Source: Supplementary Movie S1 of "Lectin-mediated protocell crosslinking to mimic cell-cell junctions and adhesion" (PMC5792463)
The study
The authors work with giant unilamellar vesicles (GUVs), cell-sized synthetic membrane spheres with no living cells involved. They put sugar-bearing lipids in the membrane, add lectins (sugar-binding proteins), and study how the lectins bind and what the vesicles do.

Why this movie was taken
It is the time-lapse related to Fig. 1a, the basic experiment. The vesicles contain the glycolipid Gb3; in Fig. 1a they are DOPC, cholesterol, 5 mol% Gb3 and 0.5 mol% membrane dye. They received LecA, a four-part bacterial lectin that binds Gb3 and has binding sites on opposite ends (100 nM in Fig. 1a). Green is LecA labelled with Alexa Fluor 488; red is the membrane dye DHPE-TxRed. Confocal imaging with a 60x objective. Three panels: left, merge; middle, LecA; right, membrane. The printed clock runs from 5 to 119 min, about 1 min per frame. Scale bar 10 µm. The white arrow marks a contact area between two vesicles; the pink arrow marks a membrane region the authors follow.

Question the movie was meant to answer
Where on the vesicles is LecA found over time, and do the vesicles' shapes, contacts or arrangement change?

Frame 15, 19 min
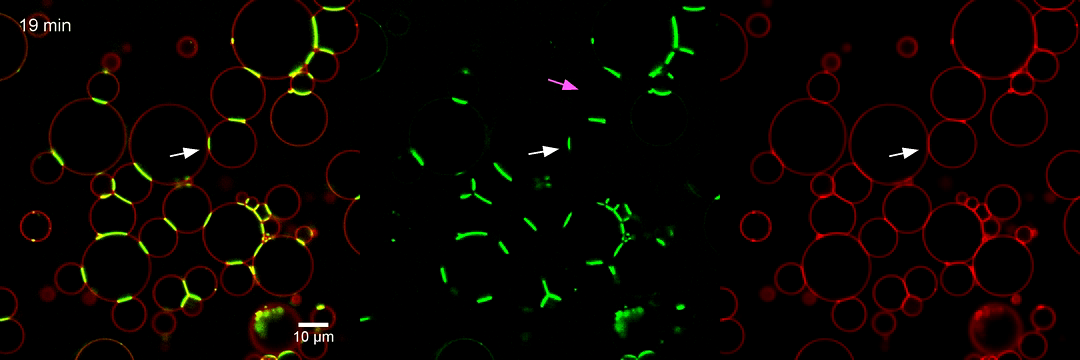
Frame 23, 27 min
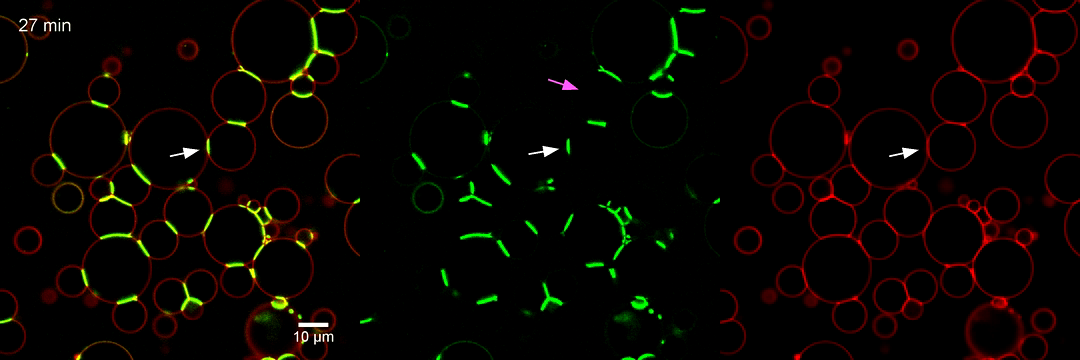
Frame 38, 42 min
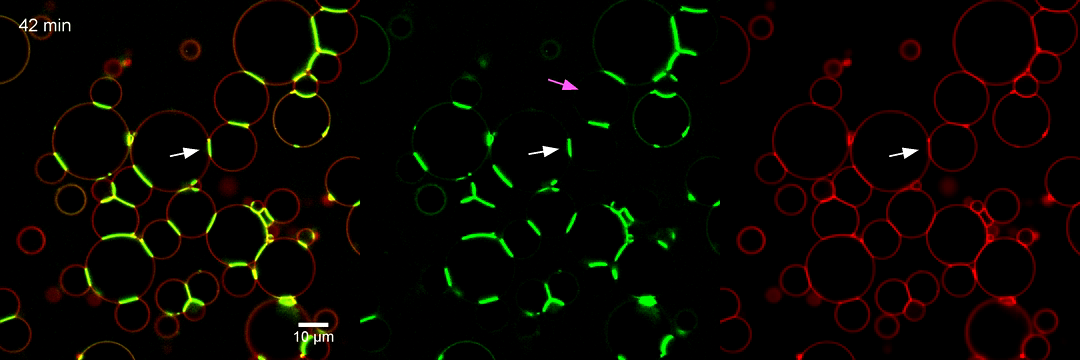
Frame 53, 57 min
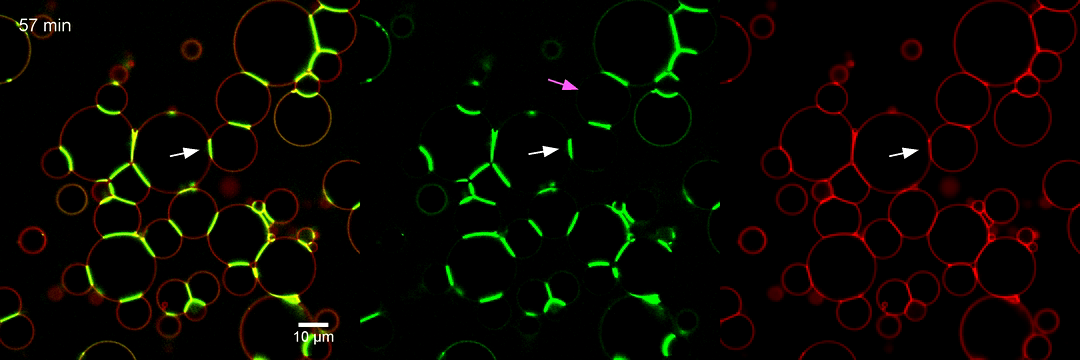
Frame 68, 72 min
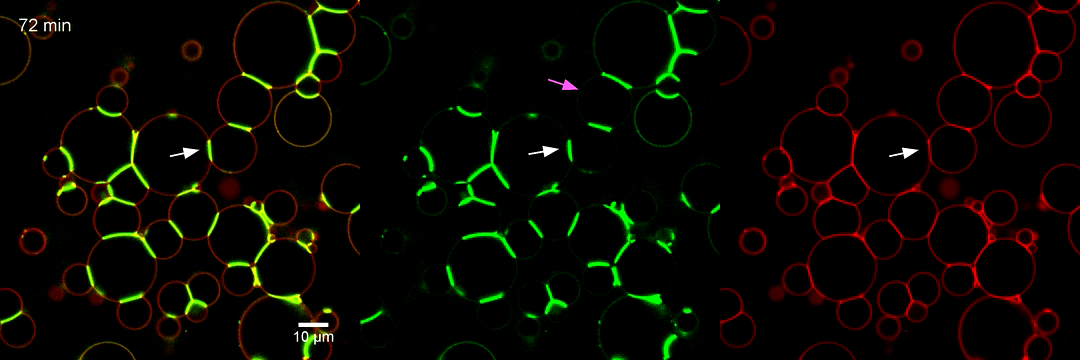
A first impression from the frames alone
Abrupt one-minute wetting transition with apparent loss of vesicle volume and collapse of the coat. Seen: after more than half an hour of slow plaque growth, between 42 and 43 min the contacts lengthen sharply, those with the two small vesicles bow into the large vesicle, a three-way junction forms and the free coat drops to about a fifth. The cross-section falls by about 9% (measured in the notes) and does not recover. Known: tense giant vesicles can open transient pores and lose volume. Inference: adhesion or lectin binding raised tension until a short-lived pore released it, after which the softened vesicle wetted its neighbours. No LecA is seen entering the lumen.

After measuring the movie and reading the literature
Stuck vesicles shrink abruptly, one wetting its neighbours
In a cluster of artificial membrane bubbles glued together by a sugar-binding protein, 4 of 10 bubbles that could be followed lost 8-27% of their visible cross-section in a single one-minute step, and in two of them the contact with a neighbour grew at the same moment; why they shrank was not tested.

No test of a pore was possible here: the movie has one frame per minute, no lumen dye and no z-stack. What follows separates what is seen from that cause.

These are giant vesicles stuck together by LecA, which gathers in the contacts. For 38 frames the large left vesicle, V, changes little: flat contacts with two small neighbours and a free coat that slowly brightens. Between frames 38 and 39 its cross-section falls 8.9% and stays down, and its free-arc radius drops from 13.10 to 12.82 um while a neighbour and an isolated vesicle hold constant; a fit on fewer arcs gives a smaller drop, 1.2-2.2%. Its contact with the right neighbour roughly doubles in length, a plaque with the pentagonal neighbour appears, and two small vesicles bulge into it. The free coat falls to about one sixth.

A contact bowing into V means V's pressure fell below that of its small neighbours. Larger contacts at constant volume would push the free radius up to 38.2 px; it fell to 37.2. A hand-set truncated-sphere model gives a 7-8% volume loss. A vertical shift of about 2.8 um could mimic the radius change but not the contact flip. Loss of volume in V is therefore well supported; the pore is inferred.

Of 10 vesicles with usable tracks, 4 show an abrupt lasting lumen drop: one at frame 11, the left small vesicle at 38, V at 39, and the top small vesicle at 98. The match is incomplete. Only 2 of the 4 lengthen a contact in the same frame, the top vesicle's fitted radius does not step, and only V shows a slow radius rise beforehand, while vesicles that never step also rise. So tension build-up by adhesion is not established, and 'shrink then wet' is a description of V and perhaps the top vesicle, not a rule. The pink-arrow vesicle loses coat without a lumen step at 107, so V's coat fall is probably lectin moving into new contact. Absence of LecA in the lumen says nothing, because the display is clipped.

The paper prints this field before and after (Fig. 1a) and supposes that tension from volume constraint opposes contact growth, but I found no mention of the step. The physics is in print: Parolini and colleagues saw sudden irreversible contact-angle jumps in DNA-tethered vesicles, some matching volume drops, and named transient pores or membrane uptake. What is left as new is a lectin-glued cluster with no deliberate temperature change, and one case of two touching vesicles shrinking a minute apart. A lumen dye and z-stacks would settle the cause.

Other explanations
1. Focus or z-shift of V (about 0.1). Needs about 2.8 um of vertical motion in one frame if the section began at the equator. Unchanged sharpness is a weak test. A pure shift does not predict the contact curvature flip or the coat fall. Not excluded without a z-stack; for t1 and left small, where contacts do not jump, a shift is harder to reject.
2. Gain of membrane area (the bright V-R aggregate merging, or hidden folds released) at constant volume (about 0.1). The aggregate is reorganised at frame 39, which is for it; it predicts an equal or larger free radius, which is against it.
3. Wetting jump onto a newly reached neighbour without volume loss (about 0.05). V does gain a contact; constant volume is contradicted by the falling radius.
4. Knock-on from the left small vesicle, which shrank one frame earlier (about 0.2 as trigger, compatible with a pore). Seen once; the other two steps have no partner found.
5. Osmotic swell-burst rather than adhesion tension (about 0.25). Osmolarity is stated as matched; one isolated vesicle keeps a flat radius, which is too few to decide.
6. Light-driven poration (about 0.1): untested.
7. Splice, drift or display artefact: rejected, whole-frame differences at frame 39 are ordinary and other vesicles are unchanged.

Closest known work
Nearest: PMC4354032 (Parolini et al. 2015, opened). DNA-tethered giant vesicle pairs on first cooling show relaxation events 'visible as sudden jumps' in contact angle, attributed to drops in reduced volume by transient pores from raised tension or by added membrane; some correlate with measured volume drops; irreversible. Same: contact jump, volume drop, irreversibility, proposed cause and rival. Left as new: lectin linkers with no deliberate temperature change, a cluster rather than a pair, contacts bowing into the shrunken vesicle, free-coat fall, and one case of two touching vesicles shrinking a minute apart.
PMC4197780 (opened in passages): osmotic swell-burst cycles, transient pores resealing within 1 s; no adhesion in the passages read.
PMC6182566 (opened in passages): Janus lectin cross-linked vesicles, 'elongated and rather planer' interfaces; no jumps in the passages read.
PMC12818271 (review, opened in passages): cites LecA cross-linking; no such step found there.

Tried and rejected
Inner-edge lumen for R failed (printed arrow inside it); its arc-fit radius was used. Automatic tracks for LL, Mid, MR and arrowN did not lock and were discarded, as was the apparent step in 'free' near frame 20, where the tracker had been on the left small vesicle; late excursions in V, low and top after about frame 95-110 were treated as tracking failures, so late steps in them are not tested by radius. A first tracking run gave no output and one script stopped part way. The pink-arrow vesicle near frame 107 gains a contact and loses coat without a lumen step (2079, 2114, 2092), although its fitted radius then falls as the new contact grows: coat loss alone does not imply volume loss. The idea that a slow radius rise marks a vesicle about to step was rejected: 1 of 4. Lumen green as a leakage test was rejected because the background is clipped.

